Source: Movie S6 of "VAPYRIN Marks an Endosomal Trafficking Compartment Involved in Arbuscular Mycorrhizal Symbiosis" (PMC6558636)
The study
The authors study VAPYRIN, a plant protein required for arbuscular mycorrhizal symbiosis. Tagged VAPYRIN was already known to label small subcellular structures of unknown identity ("Vapyrin-bodies"). To find out what they are, the authors co-express it with a panel of fluorescent markers for different compartments.

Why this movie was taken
It is one of several marker tests. Nicotiana benthamiana leaves were infiltrated with Agrobacterium for transient expression and imaged by confocal microscopy 2-5 days later. Green is VAPYRIN-GFP; red is mCherry-RabA5d (Wave line 24R), used as an endosomal/recycling endosome marker. Yellow means both signals in the same pixels. The two channels were acquired sequentially to avoid bleed-through. Single merged panel, 32 frames; the printed clock runs from 00:00 to 01:19 (read as min:s, about 2.6 s per frame). The bar's length is not stated for the movie; the matching still figure uses 10 µm. Most of the last frame is blank (black).

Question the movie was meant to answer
How are the VAPYRIN and RabA5d signals positioned relative to each other, and how does each behave over time?

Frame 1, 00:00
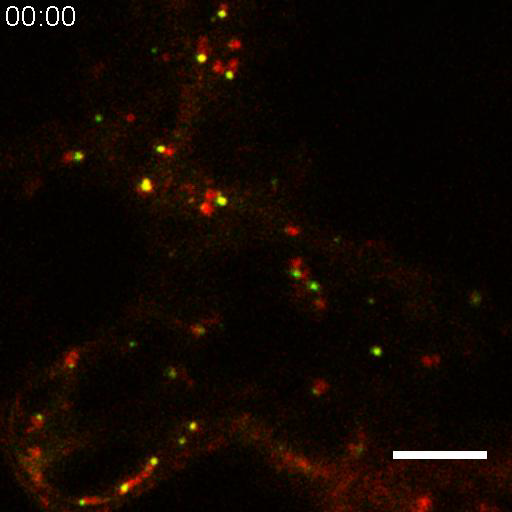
These are living leaf cells, probably epidermal, in which a large vacuole normally presses the cytoplasm into a thin cortical layer and strands. Actin and myosin carry organelles through this cytoplasm. RabA5d is a Rab11-type GTPase, and its relatives act in traffic between the trans-Golgi network or recycling endosomes and the plasma membrane [PMC9188535]. VAPYRIN combines a VAP-like MSP domain with ankyrin repeats, both suited to protein binding, and is needed for intracellular accommodation of mycorrhizal fungi [PMC9445082]. No fungus is involved here, so the test is where the expressed protein goes by itself.

At the start, VAPYRIN is concentrated in compact bodies, about 0.6-1 µm wide if the bar is 10 µm, and RabA5d marks separate, less regular compartments over a faint diffuse pool. About half of the bright bodies have a distinct RabA5d compartment within 1.2 µm, as if docked beside them; others have none, and some RabA5d compartments also stand alone. Bodies also carry signal in the RabA5d channel at their own centre, roughly in step with their VAPYRIN brightness. This could be RabA5d within the bodies or residual crosstalk, so only a separate flanking compartment is counted as a partner here. Along one curved cytoplasmic layer, VAPYRIN bodies dot a RabA5d-labelled strand. The side on which RabA5d lies varies between pairs, which argues against a uniform channel shift. One frame cannot separate stable attachment from chance crowding; shared movement would favour attachment.

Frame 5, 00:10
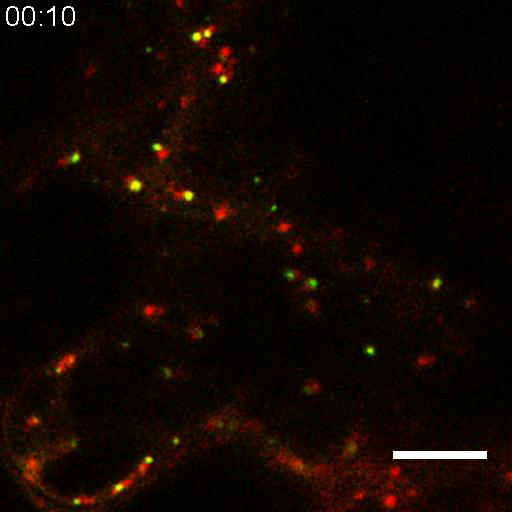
The pairing between VAPYRIN bodies and RabA5d compartments is durable in some cases and reversible in others. In the central cluster, a body touching two RabA5d compartments ends up between them; one then parts from it and lies several micrometres away by 00:10 (taking the bar as 10 µm), while the body moves off with the other still beside it. That shared travel exceeds the slight drift of the whole field, so it favours a physical link, although riding the same cytoplasmic stream could look similar. A neighbouring pair stays joined as its RabA5d partner swings partway around the body.

The brightest body, which earlier seemed to coincide with RabA5d, now shows a distinct RabA5d flank as well. Its centred marker-channel signal persists almost unchanged, so the flank reveals a second structure beside it but does not explain the central overlap. Two upper bodies draw close without visibly fusing. One body among the pairs lower down stays nearly still with no separate RabA5d compartment beside it, so stable VAPYRIN bodies do not require continuous contact with one. Tethering through VAPYRIN's binding domains is possible but untested here.

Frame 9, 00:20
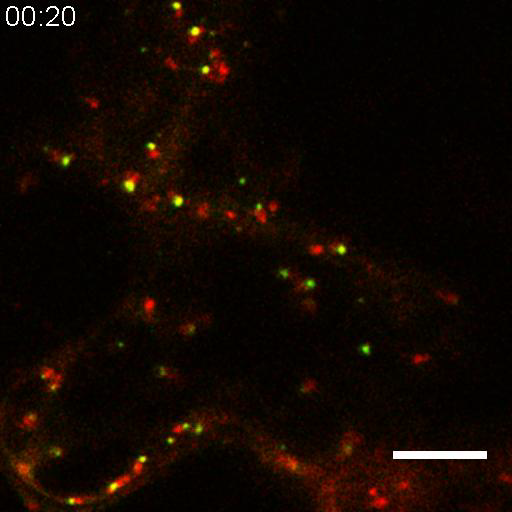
RabA5d compartments both join and leave VAPYRIN bodies, so the association is dynamic from both sides. On the main strand, a small body that is alone at 00:10 creeps about 1 µm (10 µm bar) beyond the field drift while a RabA5d compartment travels more than twice as far to reach it, and the two touch from about 00:18. Nearby, a larger body loses most of its RabA5d partner, keeping only a faint flank. A RabA5d cluster between them resolves into two spots, either by fission or by separation of neighbours.

Long-range transport starts abruptly: the body at the far end of the strand creeps, then covers roughly 6.7 µm in the last 2.6 s, about 2.6 µm/s, toward a RabA5d compartment moving slowly the other way. Such stop-and-go, opposed motion suggests myosin-driven transport on actin rather than one bulk stream. The speed fits known carriers in this species, where Golgi stacks average about 1.1 µm/s and a myosin-receptor compartment about 3.2 µm/s [PMC4591342].

The brightest pair and the one above it stay joined. The two upper bodies part again, each beside RabA5d, supporting contact without fusion. The isolated body remains intact without a separate partner.

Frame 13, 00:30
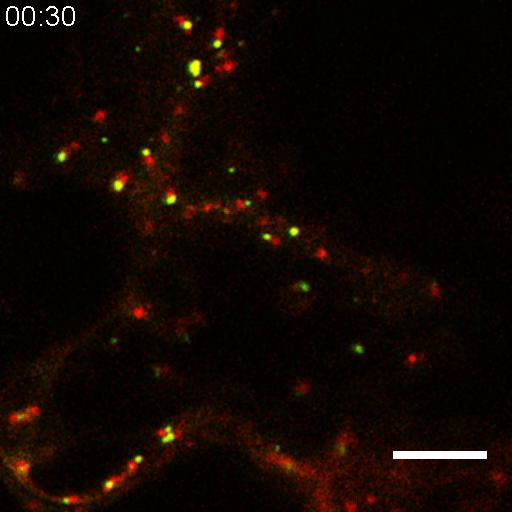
VAPYRIN bodies move both with and without a separate RabA5d compartment, and an encounter does not always produce a pair. The fast body on the main strand meets the opposing RabA5d compartment, passes it by 00:23 and nearly halts by 00:28, leaving it behind. Proximity alone therefore does not ensure capture.

Meanwhile, one of the two bodies below this strand leaves its neighbour and moves up toward the strand with RabA5d at its side. Another pair enters at the top and travels down still joined. Conversely, a small body at the far left leaves a RabA5d neighbourhood and travels about 6 µm (10 µm bar), ending with no separate partner. A docked RabA5d compartment is thus probably not required for motility, although weak marker-channel signal at the body's own centre leaves some RabA5d within it possible.

The two brightest central pairs persist, and the body that had kept only a faint flank regains a distinct RabA5d flank, by re-contact or refocusing. Bodies on the curved layer crowd together without clear fusion. A large, bright body appears abruptly near the top by 00:30, probably carried in rapidly or from another focal plane rather than newly assembled.

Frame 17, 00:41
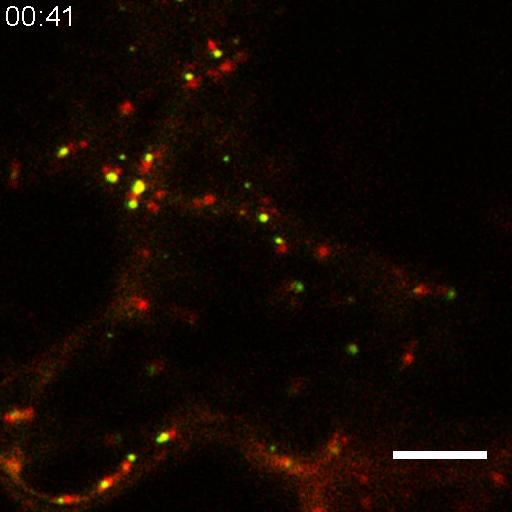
Rapid transport brings VAPYRIN bodies and RabA5d compartments together, but only some encounters persist. The large body runs down the strand, covering about 7.5 µm in its first 2.6 s (10 µm bar), then slows and stops beside the bright pair at the inner end of the main strand. That pair's RabA5d compartment now sits between two VAPYRIN bodies, and the assembly shifts together by about 2.4 µm from 00:36 to 00:41 while the brightest pair beside it barely moves, consistent with tethering or a shared track. The run supports rapid delivery as the reason this body appeared at 00:30. The pair at the top moves the opposite way, toward the edge of view, which argues against one bulk stream.

Other contacts fail. A body at the lower junction touches a nearly stationary RabA5d compartment, passes it and disappears from view by 00:41. On the main strand, a RabA5d compartment leaves a small body, which then appears to move off the strand. Farther along, the larger body passes its smaller neighbour, which keeps its RabA5d partner. The crowded bodies on the curved layer partly disperse, again without clear fusion.

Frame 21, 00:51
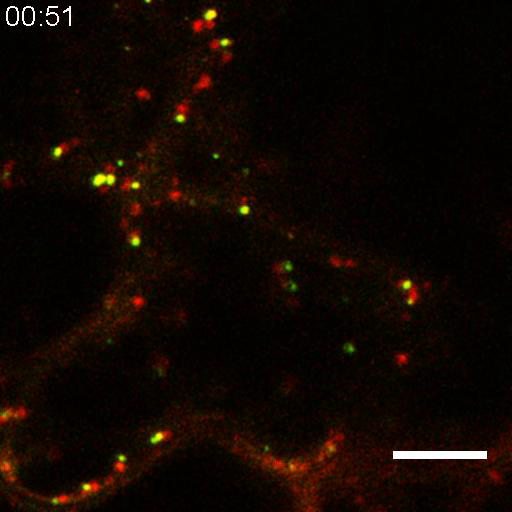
RabA5d and VAPYRIN bodies keep regrouping, and partners are shed selectively. In the central assembly the larger body leaves the shared RabA5d compartment, which stays with the lower body; that pair then travels about 4 µm (10 µm bar) away down another strand, RabA5d trailing. The earlier joint movement was therefore temporary for one body but durable for the other, consistent with contacts of unequal strength or lifetime. The released body joins the neighbouring pair; the two VAPYRIN bodies seem to merge at 00:49 but are distinct again at 00:51, so they touched without fusing.

At the far strand, a body covers about 5 µm by 00:46, then stalls against a RabA5d compartment that has barely moved, with a smaller VAPYRIN spot on its other side. This suggests capture, or a shared stopping point on the track.

A pair leaving the main strand stays joined as RabA5d swings around its body. The isolated body and most curved-layer pairs move only with field drift.

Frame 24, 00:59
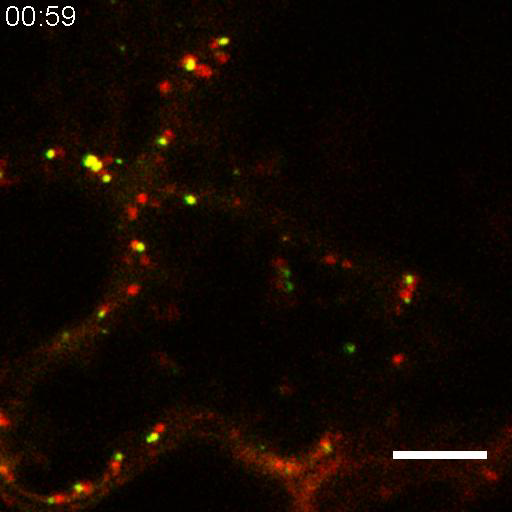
RabA5d contact and VAPYRIN-body transport uncouple again: one body drops its partner as it runs, while others carry theirs along. The large body on the main strand moves about 6 µm (10 µm bar) toward the junction. Its small RabA5d companion trails at 00:54, is clearly separated by 00:56 and stays near the starting point, as if motor pull had exceeded a weak tether. By contrast, two pairs descending from the top stay joined over roughly 6 and 3 µm; the faster passes another pair that hardly moves.

At the central cluster, a third body arrives with RabA5d, which now lies between it and the two bright bodies. Those two overlap more closely but still show two lobes, so fusion is not established.

The far-strand assembly persists with RabA5d still between its bodies, strengthening capture or a shared stopping point. The pair on the descending strand nearly halts while RabA5d shifts around its body, suggesting a flexible contact. The isolated body remains unpaired.

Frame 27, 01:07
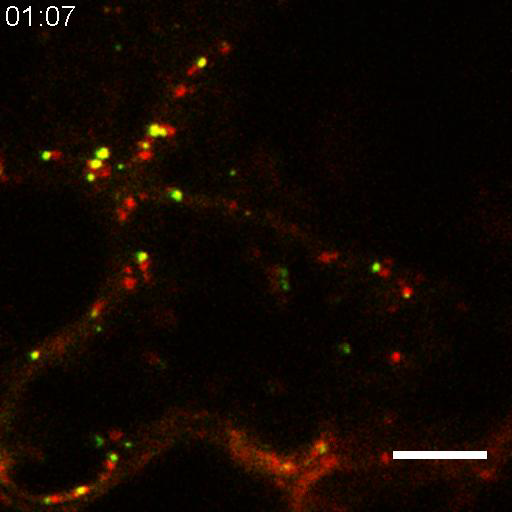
The closest VAPYRIN contacts come apart again, so these bodies cluster without merging. The two bright central bodies, nearly superimposed at 00:59, are clearly separate by 01:01 and stay distinct beside RabA5d.

Clusters also exchange members. On the upper strand a large body descends about 7 µm with RabA5d (10 µm bar), then slows sharply on reaching a slower pair. Small VAPYRIN spots flank it at 01:04; by 01:07 one lies ahead with its own RabA5d, though which spot is which is uncertain.

The far-strand assembly splits into two VAPYRIN–RabA5d pairs about 4 µm apart, so the earlier stop was temporary, and RabA5d had probably been at least two abutting compartments. On the curved layer, an elongated VAPYRIN signal resolves into two bodies; the larger leaves the layer, dims, probably by leaving focus, and separates from RabA5d. Another body glides down the descending strand with no separate RabA5d compartment beside it, only centred marker-channel signal, again separating motility from docking.

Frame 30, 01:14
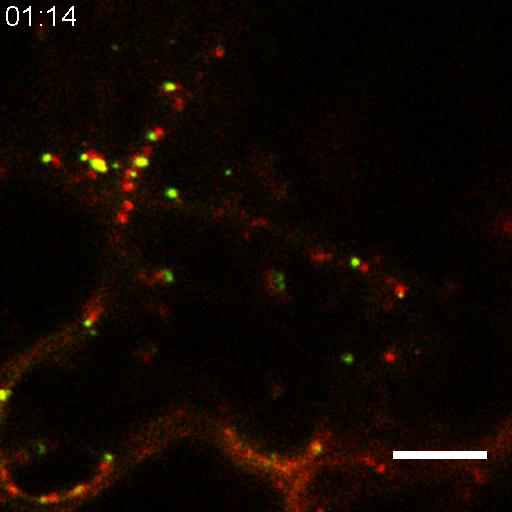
The VAPYRIN bodies and RabA5d compartments on the upper strand advance as a loose convoy that partly breaks up. The large body and the pair ahead of it keep moving, roughly 3.5 µm (10 µm bar), while a smaller body drops behind with its own RabA5d compartment. It therefore separates from another body without losing its partner. By contrast, the pair following from above loosens: its body advances about 4 µm and draws level with a slower RabA5d compartment by 01:12, then stalls as that compartment moves ahead. The RabA5d that had led this body is no longer distinct, leaving only a faint flank.

In the central cluster, the two bright bodies close into one elongated signal by 01:09 and stay unresolved. Because they separated after earlier contacts, close apposition is likelier than fusion. The third body and RabA5d shift around them, suggesting flexible links.

On the far strand, one pair widens its gap from the other, mostly in the last step, with RabA5d attached. The pair below the junction moves sideways together. The isolated body, which had followed only the field drift, shifts about 0.8 µm between 01:12 and 01:14 and brightens, probably by moving into better focus, while nearby RabA5d stays put. Meanwhile, the body on the descending strand speeds up to about 0.9 µm/s, so sustained transport does not need a docked RabA5d compartment.

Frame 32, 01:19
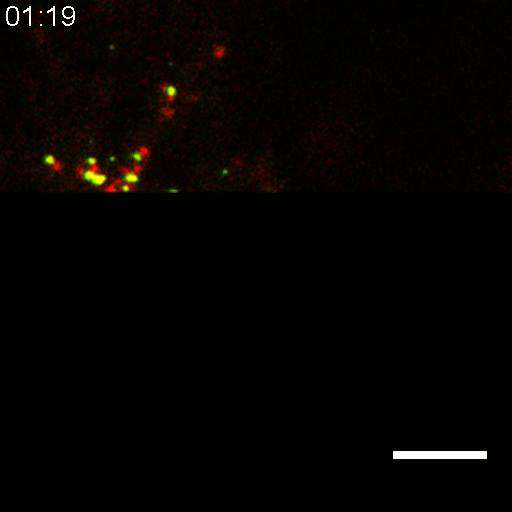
VAPYRIN bodies and RabA5d compartments keep moving as distinct but touching structures. On the upper strand, a following pair descends about 2.7 µm (10 µm bar) with RabA5d held on its trailing side, while the large body ahead advances about 2 µm, so the convoy closes up. Farther up, a faint RabA5d flank shifts from one side of a slow body to the other, by swinging or partner exchange. A far-strand pair also rotates by 01:17.

In the central cluster, the two bright bodies show two lobes again from 01:17, strengthening apposition over fusion. They shift about 1.4 µm while the pair beside them barely moves, with RabA5d still between them and the third body.

The isolated body, after its recent shift, still has no separate partner at 01:17; the lower field was not recorded at 01:19. Overall, the movie supports frequent, flexible and reversible docking of RabA5d compartments beside VAPYRIN bodies. Whether the bodies also contain some RabA5d stays open, because their centred marker-channel signal persists. Tethering remains probable but unproven, and neither cargo exchange nor fusion is shown.

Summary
In these leaf cells, VAPYRIN-GFP marks compact bodies and RabA5d marks separate, less regular endosomal compartments, which share the same cytoplasmic layers and strands. Many bodies have RabA5d at their side from 00:00. Partners can travel together, but also join or part: one body between two RabA5d compartments loses one by 00:10, and a slowly creeping body gains one from about 00:18. Movement is stop-and-go and sometimes opposed, with rapid runs of about 2.6–2.9 µm/s at 00:20 and 00:33, consistent with myosin transport on actin rather than one bulk stream. Some encounters fail by 00:30, a running body sheds its companion by 00:56, and other pairs stay joined over several micrometres. The central cluster exchanges members around shared RabA5d at 00:41–00:51. VAPYRIN bodies there meet and separate, including at 00:59–01:01, without demonstrated fusion. Bodies without a separate partner persist: one only drifts until it shifts about 0.8 µm at 01:14, another glides at 01:01–01:14. Micrometre values assume a 10 µm bar.

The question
The movie answers position and movement clearly, but the nature of the contact only partly. Over the movie, roughly 60–70% of VAPYRIN bodies have a distinct RabA5d compartment within 1.2 µm, against 11–13% when their positions are displaced by 2.5 µm, so the adjacency exceeds local crowding. The same measure gives 19–35% in the sister movie with the Golgi marker MEMB12 and 13–16% with RabD2b, against about 5–11% displaced. Side-by-side contact is therefore not unique to RabA5d but is commonest with it, with the caution that these are single movies with different cells and settings. Bodies also carry centred signal in the RabA5d channel that scales with VAPYRIN brightness, even in isolated bodies (00:00–01:17). It persists when the brightest body gains a visible flank by 00:10. Similar centred signal occurs with RabD2b and RabC1, so it may be crosstalk or genuine marker within the bodies. In mycorrhizal Medicago roots, VAPYRIN puncta did not coincide with endosomal, trans-Golgi or Golgi markers [PMC9445082].

Both signals move in stops and runs; pairs co-travel, rotate, separate and regroup (00:10, 00:41–01:01), and some bodies run without a docked RabA5d compartment (01:01–01:14). Joint travel makes tethering probable, but shared tracks remain possible, and no cargo exchange is shown. The last frame covers only the upper field.

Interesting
First, RabA5d repeatedly lies between VAPYRIN bodies (00:41, 00:51–00:59), so it might bridge them. Confidence is moderate for the arrangement, low for bridging. Compare its frequency with randomised positions and unrelated organelles, then perturb RabA5d with dominant-negative forms.

Second, VAPYRIN bodies touch and separate without clear fusion (00:49–00:51, 00:59–01:01, 01:09–01:17). They may be membrane-bound without matching fusion machinery, or non-coalescing assemblies. Confidence is fairly high for separation, low for either explanation; brief fusion followed by fission is not excluded. Correlative electron microscopy, photobleaching of single bodies and photoconversion to detect content mixing would help.

Third, RabA5d trails some moving bodies (00:51, 00:54, 01:19), suggesting the motor may pull on the VAPYRIN side, but it leads another at 01:04–01:07. Confidence is low: few pairs were followed. Scan delay is a lesser worry, because the fastest bodies show no lag of their centred marker-channel signal, unless that signal is crosstalk. Record both channels simultaneously, score leading and trailing positions across many runs, and inhibit actin or myosin.

